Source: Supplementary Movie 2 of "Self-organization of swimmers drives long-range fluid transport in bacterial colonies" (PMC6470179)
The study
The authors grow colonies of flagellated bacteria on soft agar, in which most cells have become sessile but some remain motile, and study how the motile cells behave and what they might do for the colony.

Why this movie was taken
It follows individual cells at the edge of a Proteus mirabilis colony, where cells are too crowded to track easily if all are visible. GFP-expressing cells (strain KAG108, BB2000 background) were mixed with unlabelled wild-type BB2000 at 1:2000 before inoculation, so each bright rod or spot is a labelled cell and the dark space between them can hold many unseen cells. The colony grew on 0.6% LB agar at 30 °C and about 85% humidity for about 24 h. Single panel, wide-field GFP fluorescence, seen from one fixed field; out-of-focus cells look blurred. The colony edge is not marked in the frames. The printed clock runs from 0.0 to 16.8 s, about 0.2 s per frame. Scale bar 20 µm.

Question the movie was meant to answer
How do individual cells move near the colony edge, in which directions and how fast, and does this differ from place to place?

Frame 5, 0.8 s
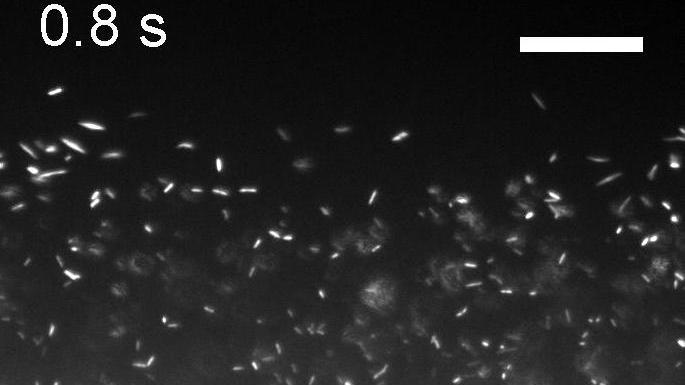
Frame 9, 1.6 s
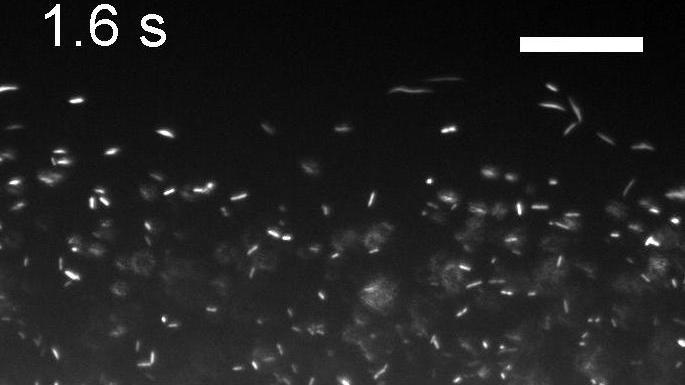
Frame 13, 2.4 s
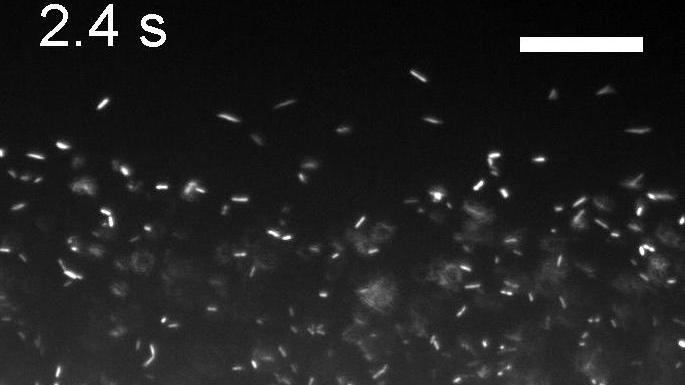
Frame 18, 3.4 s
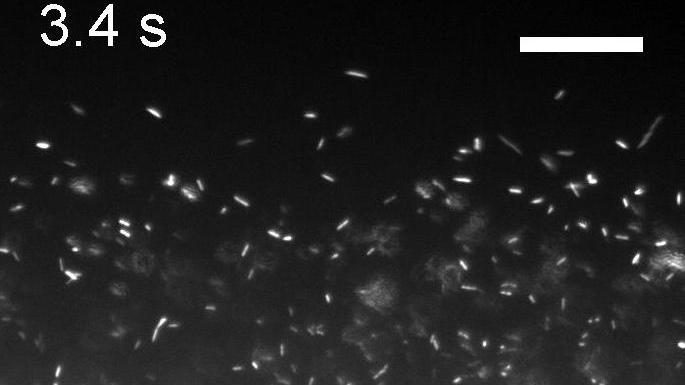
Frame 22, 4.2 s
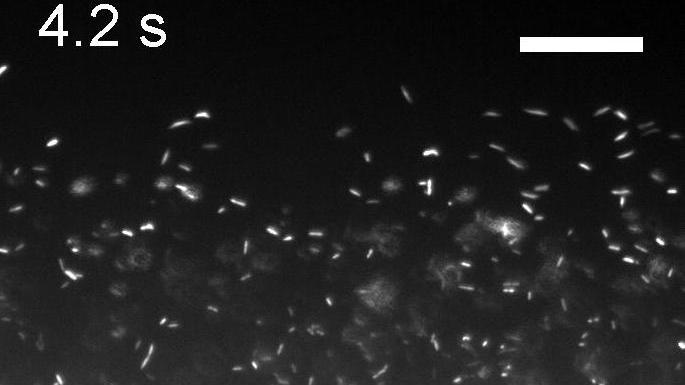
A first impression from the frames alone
Downstream swimmers reach higher peak speeds than upstream ones, as expected if self-propulsion adds to a real background flow. In the tracks measured in the notes, the fastest downstream runs (interior on the left) repeatedly reach 50-60 µm/s, with a possible 70 µm/s, while upstream runs peak near 30-40 µm/s and are often 5-20 µm/s. If motile cells swim equally well both ways, half the gap between peaks gives a flow of roughly 10-15 µm/s downstream. That could reconcile the two readings in the notes: opposite tracks show self-propulsion, and a moderate flow biases both direction and speed. The difference could instead come from frame linking, selection of fast cells, or different depths for the two directions.

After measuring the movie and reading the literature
Downstream cells outpace upstream cells at colony rim
In one movie of a Proteus colony edge, cells swimming in one direction along the rim, the direction in which the paper shows fluid circulating, go somewhat faster than cells swimming the other way, a difference the source paper already plots.

Cells near the rim of this colony swim both ways along the edge. The reader claimed that those keeping the interior on their left reach higher speeds, and read this as swimming added to a flow. The cause cannot be tested in this movie: it has no beads, no height measurement and no marked edge. The speed difference is there, but smaller than described and already plotted by the authors.

Without any tracker, leftward displacements exceed rightward ones at 20-30 µm/s in the two outermost bands. Blind tracking gives mean gaps of 3-5 µm/s in three of three mobile bands, kept when the movie is linked backwards, and none in the stuck interior. Matched for position, sharpness and length the gap is 4.4 µm/s (CI 2.4 to 6.5). Above 30 µm/s there are 17 of 263 downstream and 0 of 111 upstream segments.

Peaks are less secure. The upper-percentile gap includes zero in two of three bands, symmetric simulations reach similar values by chance, and 0 of 263 downstream segments exceed 50 µm/s. The reported 50-70 µm/s is not reproduced.

A background flow is the best explanation. Two bright clumps ran left at 32-37 µm/s, and the search found nine leftward chains and no rightward one, from at most five objects. The paper's beads circle counterclockwise at a peak near 30 µm/s, and stopping the outer ring removes the bias. Whether the clumps are carried or swim is unknown. In other movies only pattern spectra could be compared. Movie 1 shows a counterclockwise excess growing with speed at 30-60 µm depth but not at 12-20 µm; Movie 6 shows a flat excess; Movie 7 reverses at 15-25 µm for fast patterns. This is mixed support.

The arithmetic fails. Half the mean gap is about 2 µm/s, perhaps 4-5 after allowing for the tracker shrinking true gaps, against 10-15 proposed and about 30 from beads. I infer that crowded cells near the agar sample slow fluid and stick. Height differences remain open: upstream cells are slightly sharper, and the gap is small in the middle sharpness tertile.

The source paper contains the result. Fig. 1e separates speeds by direction and shows the counterclockwise excess growing above about 23 µm/s; Supplementary Fig. 1C gives mean speed by direction; the text credits the flow; Fig. 4 is the bead experiment. What remains is whether the two directions travel at different heights, for which two clumps are only a lead.

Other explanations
1. Different heights for the two directions (sole cause 10%; likely contributes). For: upstream cells are slightly sharper (57 vs 51) and brighter (142 vs 130). Against: gap stays after matching and in 3 of 3 sharpness tertiles, though only 1.5 µm/s in the middle one (14.8 vs 13.3, 28 upstream segments). Sharpness is a poor height proxy.
2. Frame linking (sole cause 5%). For: symmetric simulations reach mean gaps of 3.2. Against: tracker-free counts and time reversal. May explain the 50-70 µm/s readings; not checked track by track.
3. More downstream cells giving larger maxima (under 5%). Against: equal-sized subsamples still reach 35.7-47.8 vs 29.4.
4. Downstream cells travelling in cooperative rafts (5%). Not separable without beads in the same field.
5. Handed slowing of CW cells by contacts with the edge or outer ring (5%). Untested; loss of bias on deactivation fits it too.

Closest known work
Nearest, opened: PMC6470179, the source: same experiment, same directional speed histograms, same flow explanation. Left over as new: only the quantitative point that the half-gap falls far below the bead flow, and two fast clumps. PMC9633063 (opened, passages): centimetre-scale flow in Pseudomonas canals; no upstream/downstream single-cell speed comparison in passages read. Abstracts only: PMC7351478 (motile bacteria in imposed shear flow), PMC6668461 (upstream swimming of E. coli at surfaces), PMC13742569 (near-surface E. coli tracked in flow).

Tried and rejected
Automatic timing of foremost beads in Movie 11 failed (threshold followed the bulk front, 1.2 µm/s, meaningless); I rely on the paper's 30 µm/s. Shuffled-frame tracker null: too few segments in the outer band, no consistent left-right difference. Full-width Movie 1 spectra replaced by four-block estimates. A combined script crashed. The paper's clockwise outer ring was not seen among labelled cells here: the outermost band is bidirectional with left excess, so the topmost tracks need not be the colony edge.

